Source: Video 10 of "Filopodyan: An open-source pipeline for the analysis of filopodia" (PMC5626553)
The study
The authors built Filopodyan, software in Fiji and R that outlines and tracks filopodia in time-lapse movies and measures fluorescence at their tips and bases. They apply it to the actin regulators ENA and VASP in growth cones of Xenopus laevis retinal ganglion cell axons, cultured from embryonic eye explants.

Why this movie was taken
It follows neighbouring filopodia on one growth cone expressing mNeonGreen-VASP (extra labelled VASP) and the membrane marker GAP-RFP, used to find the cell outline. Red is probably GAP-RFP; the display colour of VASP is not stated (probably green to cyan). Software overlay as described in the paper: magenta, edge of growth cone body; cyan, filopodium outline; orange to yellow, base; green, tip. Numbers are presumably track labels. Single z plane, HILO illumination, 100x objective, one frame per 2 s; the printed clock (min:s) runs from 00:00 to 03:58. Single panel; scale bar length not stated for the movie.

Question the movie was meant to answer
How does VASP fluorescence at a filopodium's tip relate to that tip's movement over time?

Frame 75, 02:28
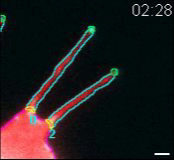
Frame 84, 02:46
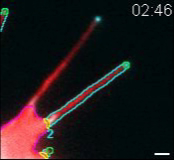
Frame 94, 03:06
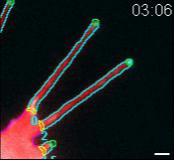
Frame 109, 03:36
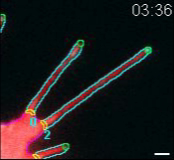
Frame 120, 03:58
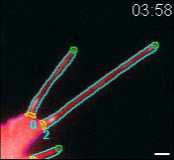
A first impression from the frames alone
Neighbouring filopodia trade length while their combined length stays nearly constant. Seen: filopodium 0 stalls and loses about a third of its length while filopodium 2 gains a similar amount. By eye on the sampled frames, their summed base-to-tip length climbs until about 02:50. It then stays within roughly 5% until 03:58, although each filopodium changes by about 30%. Filopodium 0 stops retracting and filopodium 2 stops advancing within about 2 s of each other (03:48-03:50). A simple rise or fall in shared rearward flow should push both tips the same way, so it does not explain this. Established: actin structures in one cell can compete for a limited pool of subunits. Inference: the neighbours may share a limiting local supply (actin monomer, membrane or VASP), so one grows on what the other releases. The notes record the opposite movements but not the conserved sum. This is one pair, and filopodium 15 and the distant filopodium are left out, so coincidence is possible.

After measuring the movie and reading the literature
Neighbouring filopodia seem to trade length once
In one pair of nerve-cell filopodia, one shrank as its neighbour grew by a similar amount for about a minute; no lasting trade was seen in that pair or in three other growth cones, so coincidence is the likelier reading, though a shared supply was not directly tested.

The decisive tests, ablating one filopodium and pair statistics across many cells, could not be run, so the mechanism is untested. What follows concerns one episode in one pair.

The observation holds. From 02:50 filopodium 0 falls from 114.5 to about 76 px while its neighbour, filopodium 2, rises from 100 to 136 px. Their sum stays between 203 and 218 px, and both stop at about 228-230 s. That is roughly 2.5 um, taking 15 px as 1 um.

The match is loose. Filopodium 0 first loses 2.3 px per frame while 2 gains 0.4; later 2 gains faster. With base movement removed, 0 retracts 42 px and 2 advances 32 px.

A standing shared limit would make one slow when the other surges. Before frame 86 the two instead sped up and slowed together (r +0.82), and 2 reached about 60 nm/s while 0 was growing fast. Over their whole shared record r is +0.24, with no negative excess over time-shifted pairings. Elsewhere 35 pairs in three growth cones average +0.12, and of the 7 closest only 1 is negative. Video 1's neighbours 17 and 22 also move oppositely, but their sum falls from 271 to 207 px, with a tracking gap between.

Several measurements go the other way. Filopodium 2 had slowed to 6 nm/s as 0 reversed, then sped up to 64 nm/s while 0 retracted, with 0 simultaneous or leading by about 4 s. A matched, opposite, strongly anticorrelated window is rare in unrelated tracks: 5 of 22,287 windows. In six other pairs the correlation is more negative than in all time shifts, three of them in this movie. And the other movies contain no large opposite movements in the same windows, so finding no repeat there means little. The event was also selected because it looked striking, which those rates do not correct for.

The source paper offers a simpler account of each filopodium. Figure 6 A-C shows 0 retracting as its own tip loses VASP from 184 s; D-F shows 2 advancing with little relation to its VASP. The text stresses that the two kinds coexist in one cell. It does not sum lengths or correlate neighbours in the passages read. Shared-pool theory predicts anticorrelated sizes (PMC9246132), but for filopodia I found no such report.

I judge coincidence about 75% likely and shared supply about 12%. A limit that acts only once the filopodia are long remains possible.

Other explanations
Shared limiting supply of actin, membrane or VASP (first reader's idea): about 12%.
For: sum plateau, joint stop, 2 re-accelerating as 0 reverses with 0 leading by 0-4 s; joint event rare in unrelated tracks.
Against: r +0.82 in frames 6-85, 2 not held back when 0 surges at about 95-120 s, no average anticorrelation in 35 other pairs, sum not kept in Video 1's 17/22 pair. Two filopodia being a small sink beside the growth cone is inference.

Tip VASP exchange between the two: about 4%.
For: opposite VASP levels at about 120-130 s and 195-210 s.
Against: VASP r is -0.10 over frames 6-120, -0.17 in 86-120, +0.72 in 60-85; 2 extends while its VASP is low (Fig. 6 D-F).

Common mechanical, flow or adhesion change: about 4%. Common motion may explain the early +0.82. A uniform change would push tips the same way; one reaching the two unequally is not excluded. Flow could not be measured.

Segmentation or focus artefact: about 2%. Both tips visibly move in frames and in the paper's kymographs, but base shifts help to flatten the sum.

Unassigned: about 3%.

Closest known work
Nearest is PMC5626553 (source, opened): same two filopodia, same opposite movement, plotted separately and tied to tip VASP response. Left as new: only the near-constant sum in one 70 s window, which I do not think reflects coupling.
PMC9246132 (opened): theory in which structures sharing a limiting pool show large anticorrelated size fluctuations. Same pattern as claimed, but generic, not filopodia data.
PMC4961066 (opened): review of actin assembly factors competing for a finite G-actin pool. Same resource, but competition between assembly factors and network types.
PMC4728134 (opened): over 90% of Drosophila R7 growth-cone filopodia extend and retract stochastically. Fits independence; pairs are not tested in the passages read.
PMC6863624 (not opened; abstract): flagella sharing a limiting pool, where that assumption alone does not explain severing experiments.
No report of neighbouring filopodia trading length surfaced in checks.

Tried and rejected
Shaft kymographs for rearward flow: the drawn outlines contaminate the line profile, so no flow rate is claimed.
Tip VASP from the blue channel is contaminated by the drawn circle and compression; used only for large changes, broadly in line with Fig. 6.
Main-movie pairs with the edge filopodium and filopodium 15 range from r -0.66 to +0.73; short tracks at the frame edge, reported but not read as coupling or its absence.
The +0.74 velocity r for Video 1 17/22 is discarded because it interpolates over an untracked gap.
A matched-trade score of 18/49 in the main pair against 0.7% in different-cell windows goes against coincidence, but the 18 overlapping windows are one event.
Absence of the large joint event in the other movies is not counted as evidence against coupling, because no window there offered the opposite movements needed.

